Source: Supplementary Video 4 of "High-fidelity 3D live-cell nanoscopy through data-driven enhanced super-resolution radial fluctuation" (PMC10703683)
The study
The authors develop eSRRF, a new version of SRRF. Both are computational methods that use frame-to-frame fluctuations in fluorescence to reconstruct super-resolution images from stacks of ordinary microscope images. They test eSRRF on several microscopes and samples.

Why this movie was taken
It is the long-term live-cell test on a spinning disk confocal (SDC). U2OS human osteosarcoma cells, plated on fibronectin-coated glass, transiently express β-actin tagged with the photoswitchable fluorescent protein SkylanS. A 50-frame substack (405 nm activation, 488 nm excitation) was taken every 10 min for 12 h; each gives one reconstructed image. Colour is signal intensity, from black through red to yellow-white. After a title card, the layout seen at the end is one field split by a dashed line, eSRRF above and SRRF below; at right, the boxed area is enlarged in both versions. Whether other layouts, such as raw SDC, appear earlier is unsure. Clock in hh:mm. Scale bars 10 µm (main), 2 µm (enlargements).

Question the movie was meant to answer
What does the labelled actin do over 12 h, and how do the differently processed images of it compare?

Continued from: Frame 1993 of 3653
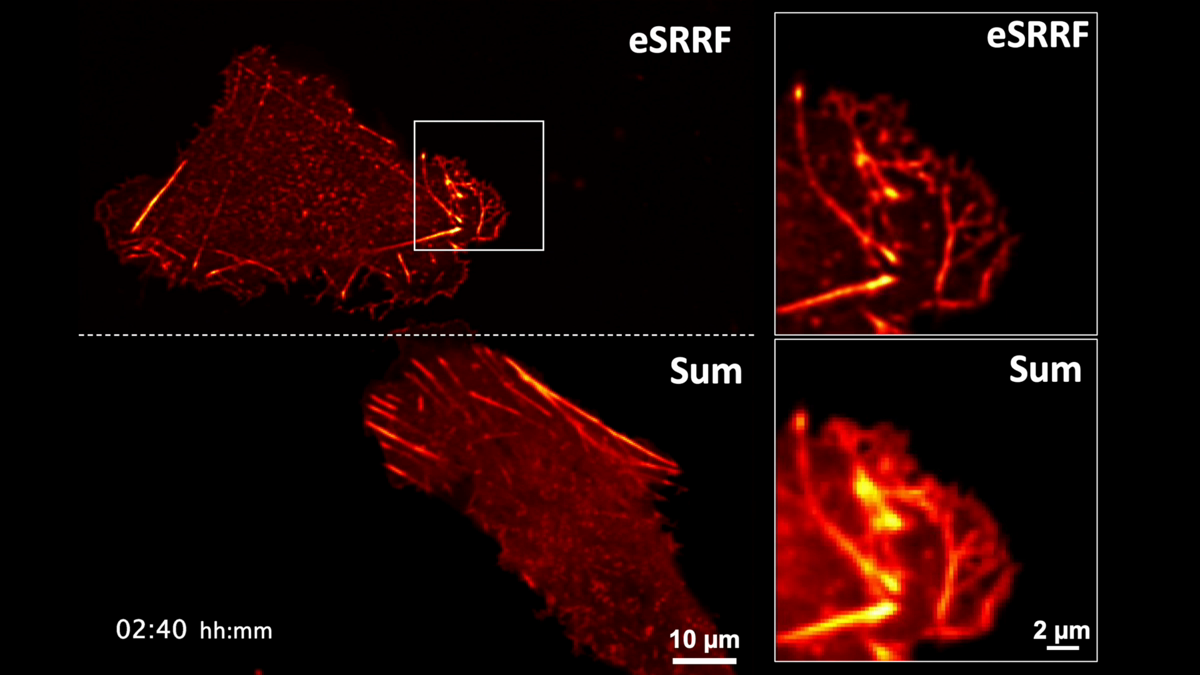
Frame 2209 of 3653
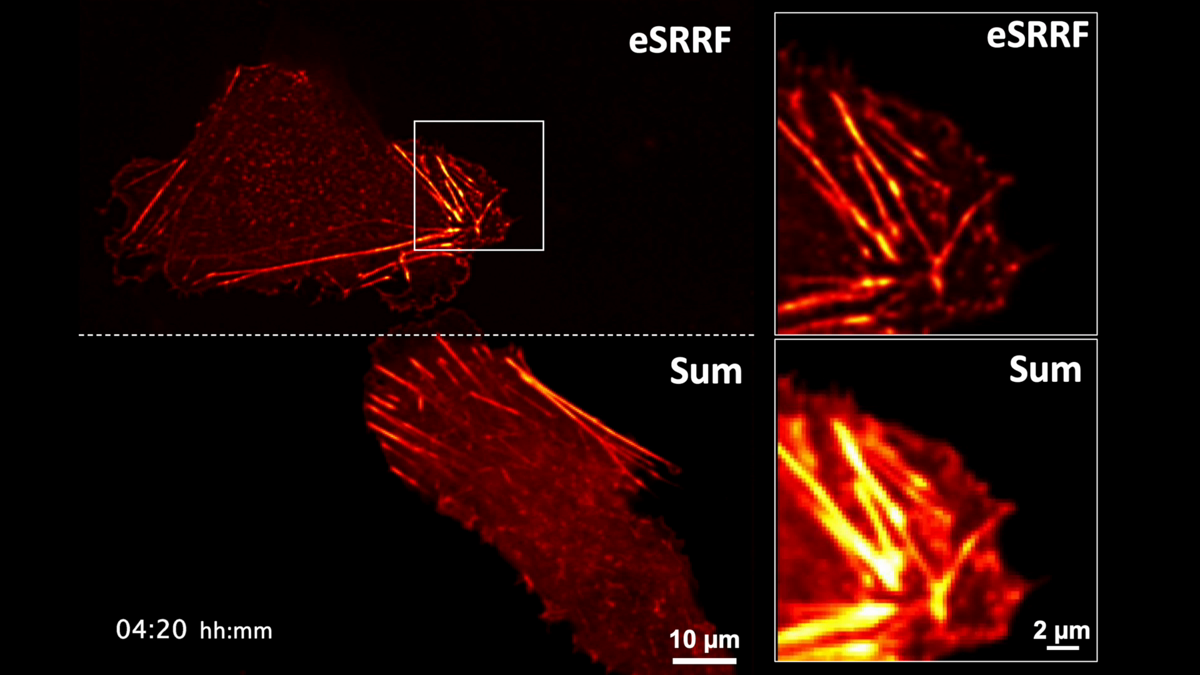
The upper U2OS cell is turning its loosely branched corner into a set of straight, tension-bearing bundles. At 02:40 the patchy actin there runs in several directions; it becomes a continuous strand by 03:00 and a straight bundle by 03:30. Beside it, the inward-bowed strand straightens and is replaced or extended by bundles reaching further along the flank, while its corner end barely moves. Myosin II probably draws filaments into line between growing adhesions. eSRRF resolves paired strands where the sum shows one thick bundle, so some of this thickening is packing of separate bundles.

Outside them, looped, gapped protrusions at 03:30–03:50 largely fill by 04:20, consistent with lamella spreading in step with bundling behind it. One long cable now spans most of the lower margin toward the opposite corner, with shorter bundles beside it near the boxed corner.

The lower cell's edge recedes further beneath its flank cable, whose fixed tip now projects from the body. That shows how its later side extension could arise, as a still-anchored remnant.

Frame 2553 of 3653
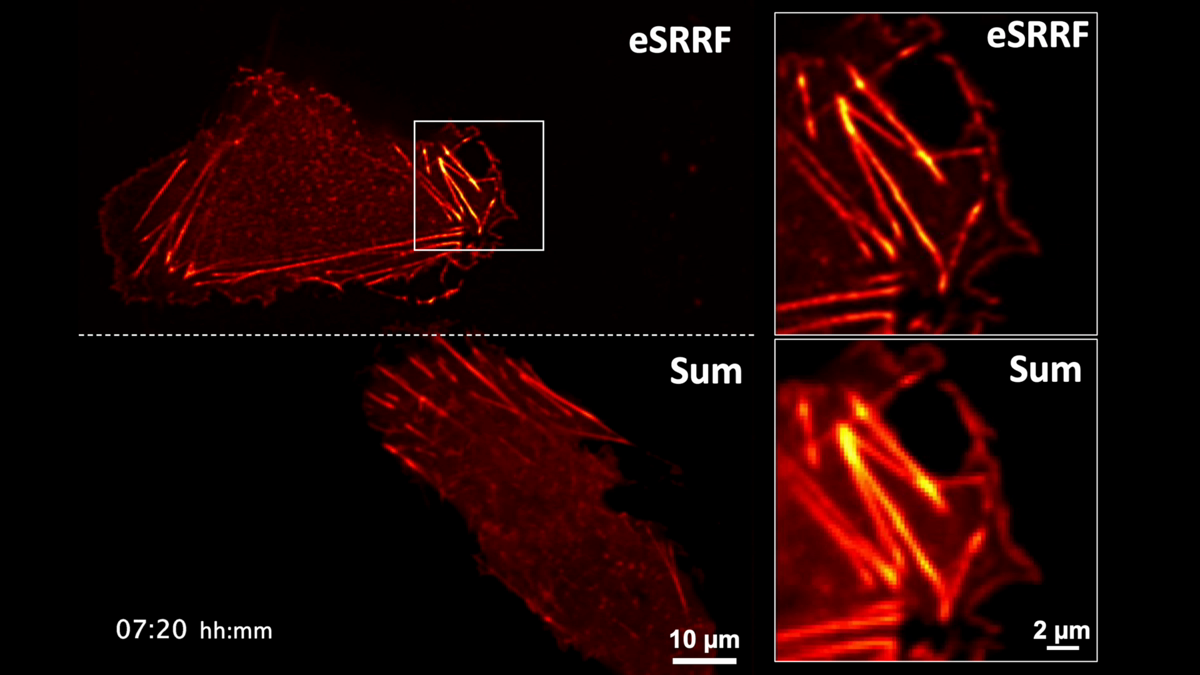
The upper U2OS cell repeatedly opens and reseals the thin lamella between its anchored bundles and its edge. Its boxed corner spreads into a broad, rounded lobe, but a gap about 5 µm across is present at 04:40, 05:10, 05:30–05:40, 06:00, 06:20, 06:50 and 07:10–07:20, and the lobe is largely refilled between these times. Several cycles may also fall between the 10-min samples. Both eSRRF and the sum show each opening, and the gap lacks even monomer haze, so cytoplasm there is probably absent or very thin; membrane is unlabelled. A narrow actin rim often remains outside it. Tension pulling the sheet apart between adhesions is plausible, but so is local relaxation: in endothelial cells, inhibiting Rho kinase opens transcellular holes that Arp2/3-dependent protrusion closes [PMC8185649]. The bundles barely move but thin to fewer, straighter strands.

The left corner's lobe and the one below the box also hollow and refill, out of step with this gap, while more bundles converge at the left corner, suggesting a growing anchorage.

The lower cell's flank cable dims as the notch beneath it deepens, and a bundle appears along the flank beyond. The projecting tip of the cable stays within about 1 µm of its earlier place, so it is becoming a narrow, anchored side extension.

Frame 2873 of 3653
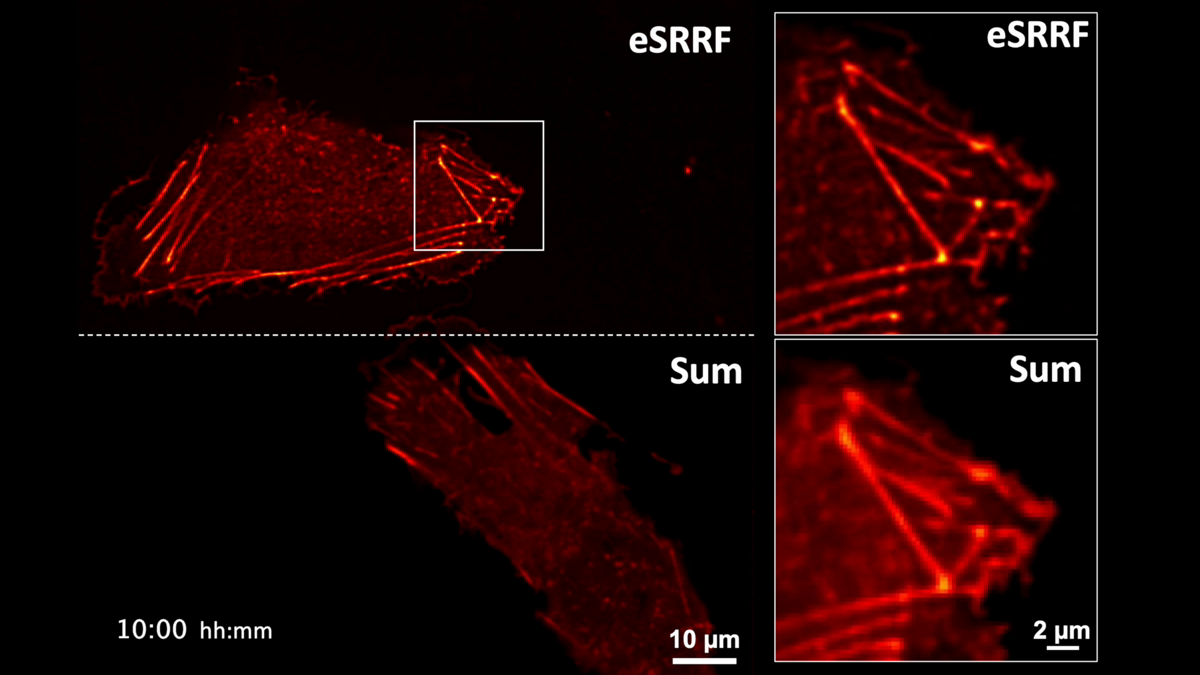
The upper U2OS cell stops reopening its large corner gap and pushes that corner forward without giving up its main anchors. The gap still closes and reopens early on: it is filled at 07:30 and 07:50, partly open at 07:40 and open at 08:00. From 08:40 only smaller openings and loops remain near the edge, and these largely fill by 10:00, in eSRRF and sum alike. The thinning was therefore reversible each time, probably through Arp2/3-driven lamella spreading back over the substrate. The main diagonal bundle keeps nearly fixed ends but thins, and inner strands fade; an outer bundle reaches the edge by 08:10. By 10:00 the corner advances into a point, and a lower-margin cable reaches the diagonal bundle's lower end, suggesting a shared adhesion.

The lower cell instead opens gaps between its upper stress fibres: a slit at 09:00 closes by 09:10, and new gaps at 09:30 become an elongated hole by 09:50–10:00, bordered by surviving fibres. Local thinning or lifting from the section could explain it. Below, the narrow side extension stays joined to the flank cable and keeps its bright tip in place, so it is most likely a still-anchored remnant left as the surrounding edge withdrew.

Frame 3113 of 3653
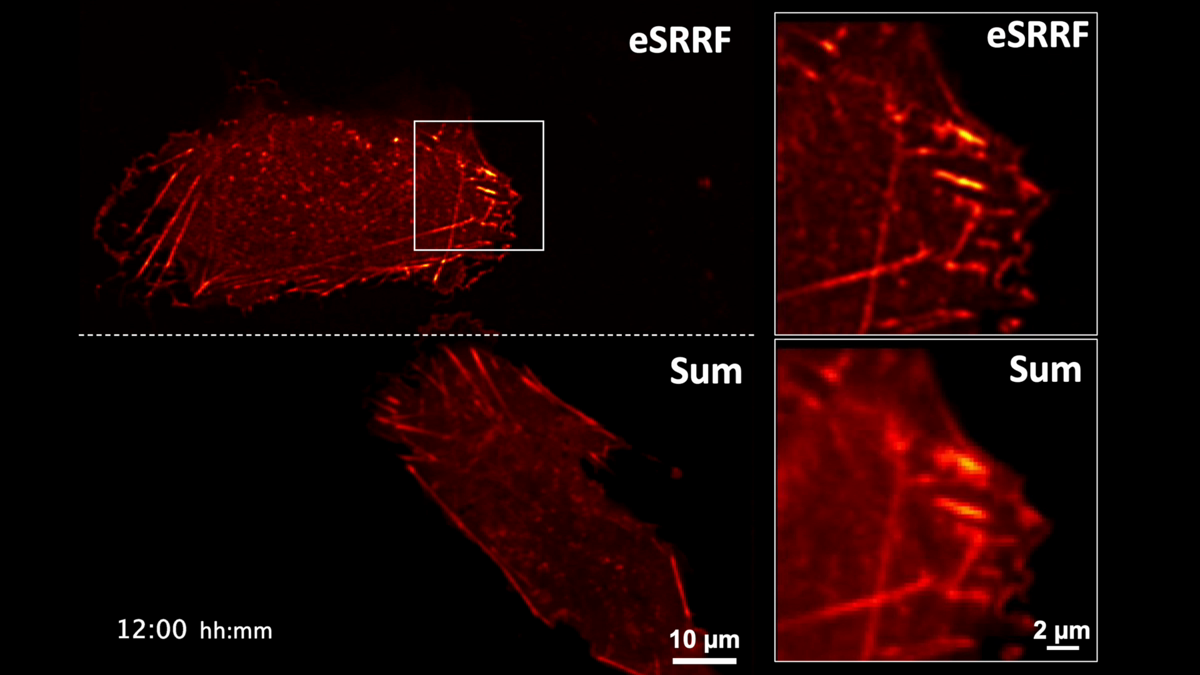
The upper U2OS cell is dismantling the diagonal bundle that had framed its corner and replacing it with short bundles pointing toward the edge. At 10:20 side strands join the diagonal, and by 10:40 it is thin and bent at a node where strands converge, as if pulled sideways. Only fragments remain at 11:00 and it is gone by 11:20. Two outward-pointing bundles near the edge brighten by 11:40, while a strand crossing behind them emerges and strengthens by 12:00. Both appear in the sum. This resembles dorsal stress fibres tied to a transverse arc in other U2OS cells [PMC4714978], probably with new adhesions at their outer ends. A small gap at the tip of this corner opens at 11:10–11:20 and refills by 11:30, and the notch above fills, so this is reorientation during spreading, not collapse.

At the opposite corner, gaps open between persisting bundles.

The lower cell's hole closes by 10:20, so that opening was transient. Its flank cables strengthen as the edge withdraws above its side extension, whose tip stays fixed.

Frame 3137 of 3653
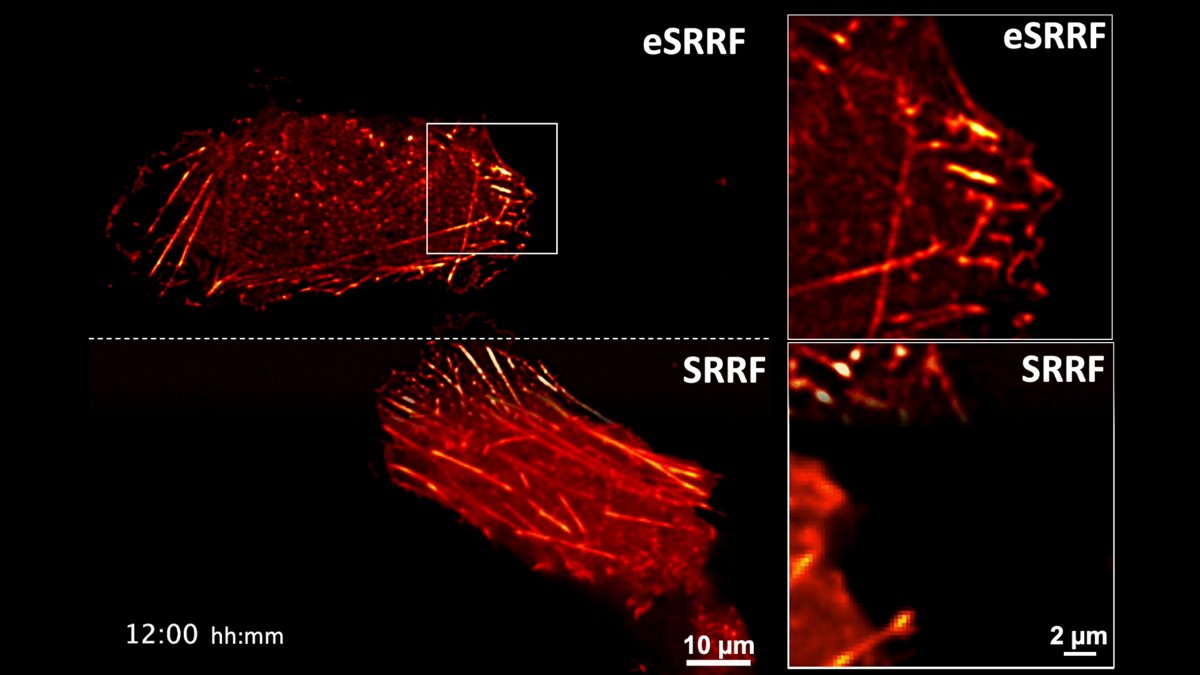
The cells have not remodelled in this interval: the upper U2OS cell is held at 12:00, with the same outward-pointing bundles and crossing strand at its corner. The lower cell has not regained its long stress fibres. Its body has gone back to the summed 00:00 image while a band of SRRF is being faded in over its upper end, so the 12:00 clock does not apply to all of it. The SRRF enlargement is mixed in the same way, and the empty gap across it is not lost lamella.

Seen this way, the lower cell's start and end can be compared: at 00:00 it covered roughly the ground around its later side extension, and several stress fibres converged nearby. That fits the extension being left behind as the edge withdrew, although it need not descend from those particular anchors. SRRF's isolated bright blobs cannot yet be judged as actin structures until matched times are shown.

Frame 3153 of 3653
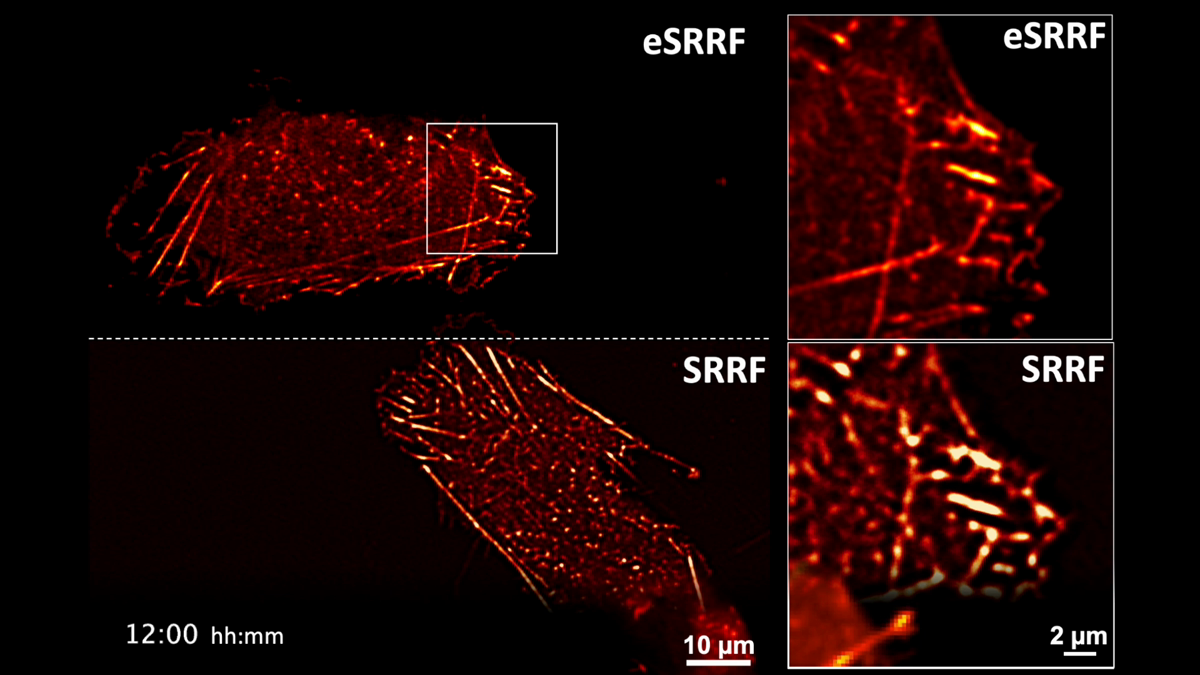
The cells do not remodel here, since both are still held at 12:00 while SRRF is wiped in, with 00:00 remaining only at the lower cell's base and in the enlargement's lower-left corner. The matched views support the upper cell's new architecture, because the two outward-pointing bundles and the strand crossing behind them lie in the same places in SRRF and eSRRF.

That crossing strand is a string of beads in SRRF but nearly continuous in eSRRF. The beads therefore cannot be read as sarcomere-like units or separate actin patches, and much of the blobbiness is probably reconstruction. The same caution applies to the bright dots across the lower cell's middle.

SRRF also shows the lower cell's lasting change, with actin cables now along both flanks and at its upper end rather than spanning its body. The side extension's tip lies close to where stress fibres ended at 00:00, strengthening the retraction-remnant reading without proving one adhesion lasted 12 h.

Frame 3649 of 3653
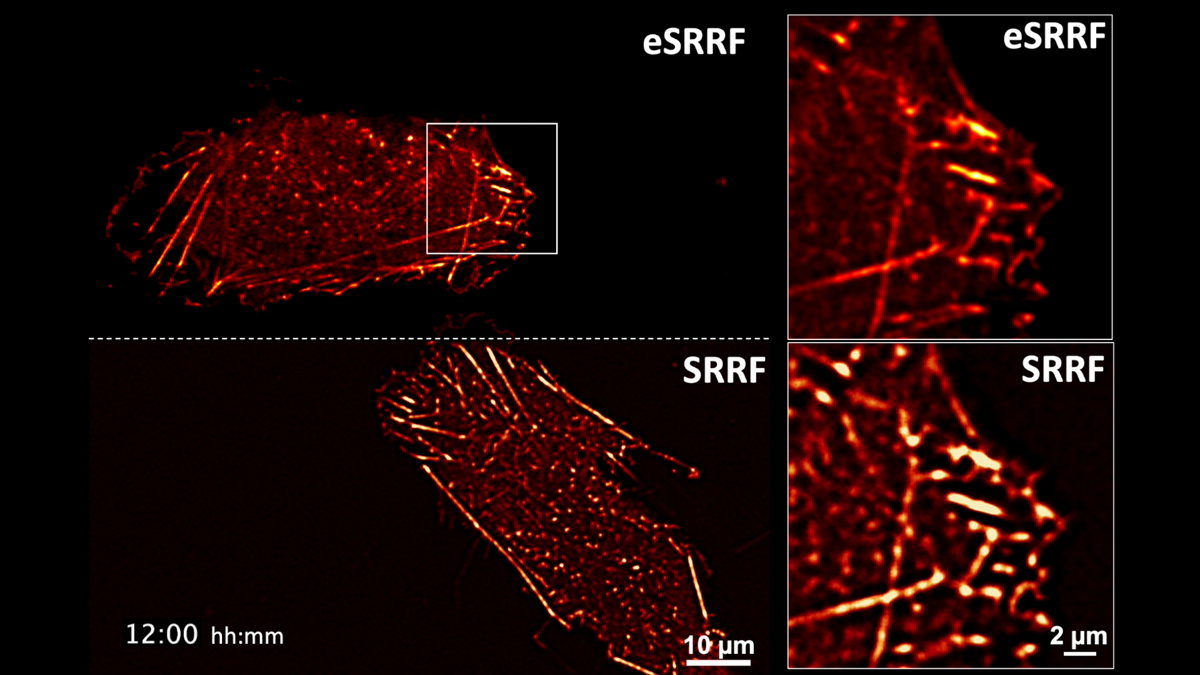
Neither U2OS cell remodels here, as both are held at 12:00 while the SRRF view is completed; the lower cell's base now belongs to that time too.

The upper cell's corner can be read in full. A long cable reaches in from the lower margin, crosses the transverse strand and ends just behind the short, outward-pointing bundles. It is about equally continuous in eSRRF and SRRF, and lies in the same place in both, as does a small hooked loop at the edge, probably a ruffle or looped protrusion. The two actin strands may be cross-linked where they cross, or simply overlap in depth. Inside the corner, SRRF shows scattered blobs where eSRRF shows faint, finer mottling, so diffuse monomer or thin cortex is likelier there than discrete actin patches. SRRF's brighter display, which clips the thick bundles, probably adds to this contrast.

The lower cell's flank cables continue toward its base, where other bundles line the margin. Both cells therefore end with contractile actin concentrated near their edges, reached through repeated local protrusion, withdrawal and repair around inferred anchors, some replaced within hours and at least one site keeping its place for most of the movie.

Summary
Two U2OS cells remodelled contractile actin around long-lasting anchor points while their edges repeatedly protruded, withdrew and refilled. Arp2/3-branched actin probably drove protrusion; myosin II, pulling between adhesions, probably straightened bundles. Neither protein nor adhesions were labelled.

The upper cell lost or replaced its initial peripheral bundles over about two hours and was triangular by 02:00. At its boxed corner, spread lamella was organised into straight bundles by 03:30, while parallel cables joined the long lower-margin fibre from about 05:50. The apex became ragged near 06:00 and receded between 07:00 and 07:50. Between 04:40 and 08:10 the corner lamella opened a gap about 5 µm across and refilled it many times. The diagonal bundle there weakened from about 09:00 and was gone by 11:20; by 12:00 outward-pointing bundles and a crossing strand occupied the corner of a rounder, elongated cell.

The lower cell lost most long central fibres by 02:00, kept short upper bundles, and later strengthened its lower flank cables. Its upper region opened a hole at 09:30–10:00 that closed by 10:20.

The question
The movie answers partly. It shows clearly that actin bundles persist, are replaced and shift toward the margins while the edges keep moving (frames 249–1681; replay, 1681–3113), although 10 min sampling misses filament turnover and probably some lamella cycles. Dimming and focus changes limit claims about actin amount.

eSRRF separates strands that the sum blurs together, at matching positions (frames 1913 and 2873). Against SRRF, matched enlargements exist only at 12:00 (frames 3153–3649): the main bundles agree in place, and the bright cable is equally continuous, but SRRF beads the fainter crossing strand and scatters blobs. SRRF is also displayed brighter, clipping its thick bundles, so contrast adds to the difference. eSRRF's continuity is more plausible for stress fibres, but without an independent structural reference its finest mottling remains unproven.

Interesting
First, the lower cell's side extension forms at the end of its flank cable and its tip stays within about 1 µm from about 03:00 to 12:00 as the edge withdraws around it. Stress fibres already ended close by near the start. One site may have stayed adhesive for nine hours or more, or successive adhesions may have formed there. The near-fixed position is clear; adhesion identity is uncertain. Paxillin or vinculin imaging with photobleaching would test this.

Second, gaps between bundles open and reseal in both cells, usually within 10–50 min. At the upper corner they recur at the same site, out of step with other lobes, which argues against whole-field focus drift. They could be tension-driven openings, local relaxation as in endothelial transcellular holes [PMC8185649], or local lifting out of the section. Reversal and recurrence are clear, cause is not. Membrane labelling with z-stacks at seconds-to-minute intervals, plus myosin II or Arp2/3 inhibition, would separate these.

Third, the upper corner replaced its diagonal bundle with outward bundles and a crossing strand between 10:20 and 12:00. This may be conversion to dorsal fibres and a transverse arc: replacement is certain, fibre class is moderately likely. Myosin II and α-actinin labels, with faster imaging and traction force microscopy, would test it.

